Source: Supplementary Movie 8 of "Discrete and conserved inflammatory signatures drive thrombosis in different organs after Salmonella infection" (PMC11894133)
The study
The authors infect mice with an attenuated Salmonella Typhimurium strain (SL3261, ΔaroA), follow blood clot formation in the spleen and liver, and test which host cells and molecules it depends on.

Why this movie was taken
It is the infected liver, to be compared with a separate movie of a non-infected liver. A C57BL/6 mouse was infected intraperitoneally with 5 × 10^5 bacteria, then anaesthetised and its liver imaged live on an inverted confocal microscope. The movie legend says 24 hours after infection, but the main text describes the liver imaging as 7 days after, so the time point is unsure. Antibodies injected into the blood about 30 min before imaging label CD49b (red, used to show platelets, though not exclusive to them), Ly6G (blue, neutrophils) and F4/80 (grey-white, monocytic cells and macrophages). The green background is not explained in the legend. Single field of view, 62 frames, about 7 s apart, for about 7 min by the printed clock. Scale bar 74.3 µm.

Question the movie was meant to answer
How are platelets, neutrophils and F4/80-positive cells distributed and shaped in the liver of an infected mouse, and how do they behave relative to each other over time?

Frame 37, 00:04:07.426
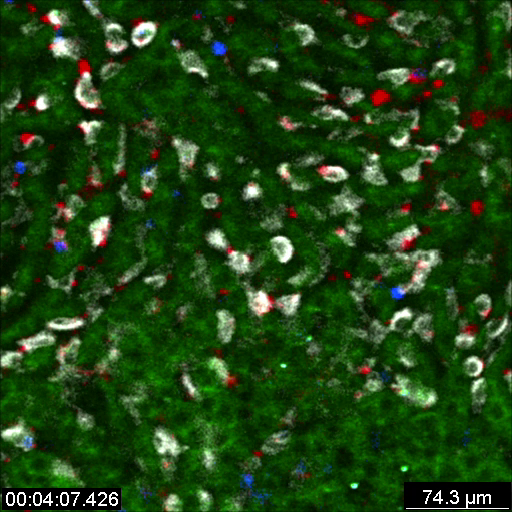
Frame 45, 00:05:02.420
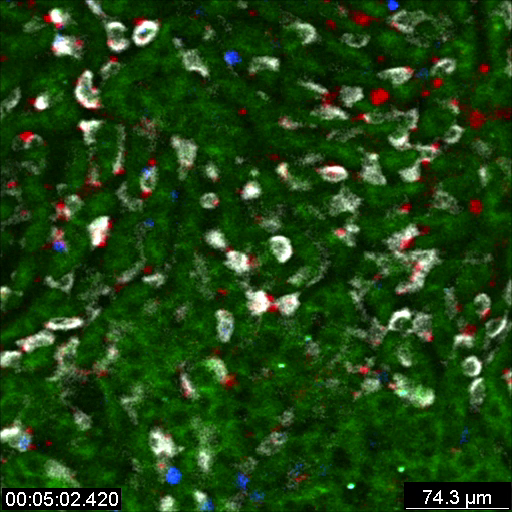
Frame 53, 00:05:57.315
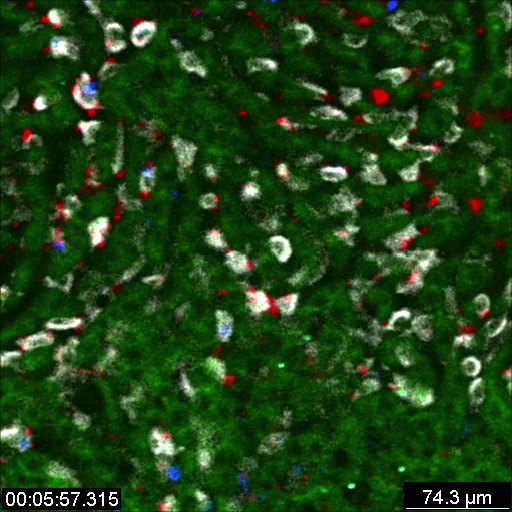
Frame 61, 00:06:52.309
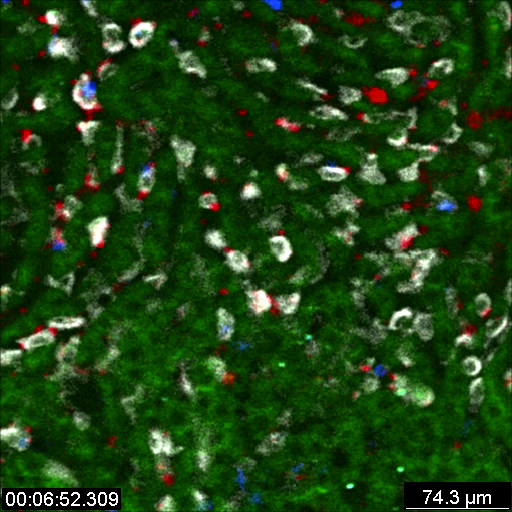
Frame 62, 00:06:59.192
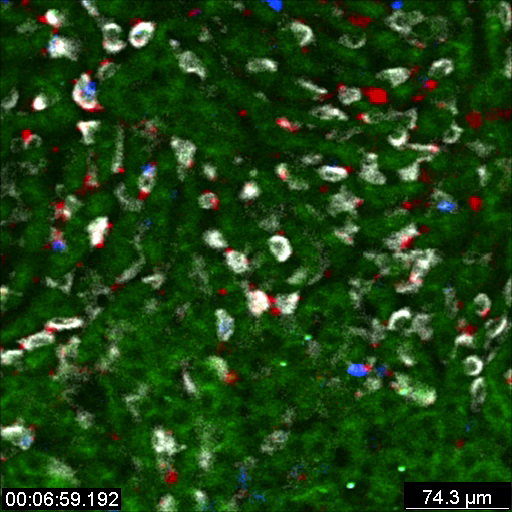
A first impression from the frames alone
A CD49b bridge builds between two macrophages, then partly shrinks. The frames show CD49b mostly as a spot or rim on the facing edge of the round macrophage early on. From about 3:33-4:07 it spreads into the gap and forms a bridge touching both macrophages. The bridge is largest around 5:09-5:57 and is patchier and smaller by 6:45-6:59. Both macrophages hold their places. The notes do not describe this, and it qualifies the summary's statement that no growing clot was seen. Inference: this may be a small, reversible platelet aggregate seeded in the slot between two macrophages, where flow is probably slow. It could be an early microthrombus step or a repeatedly failing one. Slow focus drift or an NK cell squeezing into the gap are alternatives.

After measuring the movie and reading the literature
Platelet-marker patch grows between two infected-liver macrophages
In the liver of one infected mouse, material carrying a platelet marker between two stationary macrophages shrinks, builds up again over about three minutes, dips and partly recovers, and similar gains occur around many other macrophages in the same view.

What cannot be tested comes first: this liver movie has no platelet-specific label, fibrin, flow marker or z-stack, so what the red material is, and why it changes, is untested.

Two bright F4/80-positive cells sit side by side in an infected mouse liver. The first reader saw CD49b build a bridge between them, then shrink. The change is real in this one gap but needs amending. After registration, CD49b area averages 103 px in frames 1-3, falls to 34 in frames 14-28, climbs to 144 in frames 40-47 and 183 in frames 48-53, dips to 120 and stands at 169 in frame 62 (about 0.5 µm² per px). The gap starts occupied, so this is loss and regrowth. Part of the peak is a mobile body crossing the neighbour. Strict contact with the second cell is met in none of frames 40-47 and a third of frames 48-53, so 'bridge' overstates it.

Focus is not the simple cause: cell area and spacing are steady and sharpness does not follow the gap. Gap signal does correlate with the pair's F4/80 brightness (rho 0.52), so axial movement stays a rival.

The site is one of many. Around 30 of 54 F4/80 objects CD49b gains 30 px or more, around 8 of 54 it gains 100 or more, and around 9 of 54 it is lost and regained; in the one non-infected liver movie the counts are 2, 0 and 1 of 17. Passing cells are included and display scaling may differ. A preference for slots between two macrophages does not hold up: 5 of 10 slots gain 30 px or more, and the contrast halves towards background once this gap is left out.

I read this as reversible platelet capture on sinusoidal macrophages, about 55%. An NK-like cell is the main rival, about 25%: a referee raised the marker's ambiguity, and gap brightness lies in the range of the cell-sized CD49b bodies. Splitting into lobes and the 5-fold area change argue against a single cell. 'Microthrombus' goes beyond the evidence.

The paper shows this gap without comment: its Fig. 2E 'STm day 7' liver panel matches the opening frame by eye, which favours day 7 over the 24 h legend. No passage or supplementary legend read reports its timing. Platelet aggregates on Kupffer cells in bacterial infection are known from reviews I opened. What is left is a single timed example: a new case of a known kind.

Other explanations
(1) CD49b+ leukocyte (NK-like) lodged in the gap and changing shape, about 25%. FOR: CD49b is also on NK cells; red bodies of 200-280 px exist; gap patch at peak is near that size and its brightness is in their range. AGAINST: grows from a thin rim, splits in two lobes, area changes 5-fold.
(2) Slow axial movement of a static clump through the optical section, about 15%. FOR: single plane; frames 1-3 coincide with the largest lateral offset; rho 0.52 with pair F4/80 brightness. AGAINST: F4/80 areas steady from frame 13; other stable red bodies are flat or fall.
(3) Compositing, red hidden under white F4/80 and then uncovered, about 5%. AGAINST: gap width 13-14 px from frame 25 while red rises.
(4) Antibody build-up or display drift: total red rises only 25-30%; cannot give 5-fold at one site, may add a little.

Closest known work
Nearest opened: PMC7527534 (passages), review: platelets dock on Kupffer cells and form large aggregates encasing them in bacterial infection; alpha-toxin worsens this to intravascular thrombosis. Same: platelet aggregates on liver macrophages, live imaging, bacteria. Differs, so left as new: attenuated Salmonella, probably day 7, one deposit between two macrophages that shrinks, regrows and dips within 7 min.
PMC7426443 (passages), review: Kupffer cells as docking platforms for bacteria and platelets, citing Wong 2013 (PMC4972575, tried, not available; not tested directly).
PMC8564511 (passages): CLEC4F-mediated binding and uptake of desialylated platelets by Kupffer cells; no gap dynamics in the passages read.
PMC12697973 (passages): platelet-macrophage/monocyte aggregates in schistosomiasis; other infection, no live timing in the passages read.
PMC1550823 (not opened; abstract opening only): platelet sticking in hepatic sinusoids in septic rats.
PMC11894133 (source): static liver aggregates in Fig. 2E.

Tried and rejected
Wrong crop, redone; a check did nothing.
Slot preference: the first contrast (0.135 between cells, 0.032 beside one) leaned on this gap. With a wider field it is 0.084, and 0.063 without this gap, against 0.032; 5 of 10 slots gain 30 px or more and 4 gain almost nothing (0-11 px). Not kept as a claim. In the control the order is reversed (0.007 between, 0.016 beside, 3 slots).
Uniqueness: rejected; about 15 windows gain 100 px or more, some of them passing cells such as (24,399), and 8 of 54 cell shells do.
Brightness as a test of platelet against leukocyte: does not separate them.
Focus as sole cause: no match with sharpness, but rho 0.52 with pair F4/80 brightness stands against a clean rejection. White masking: gap width steady.

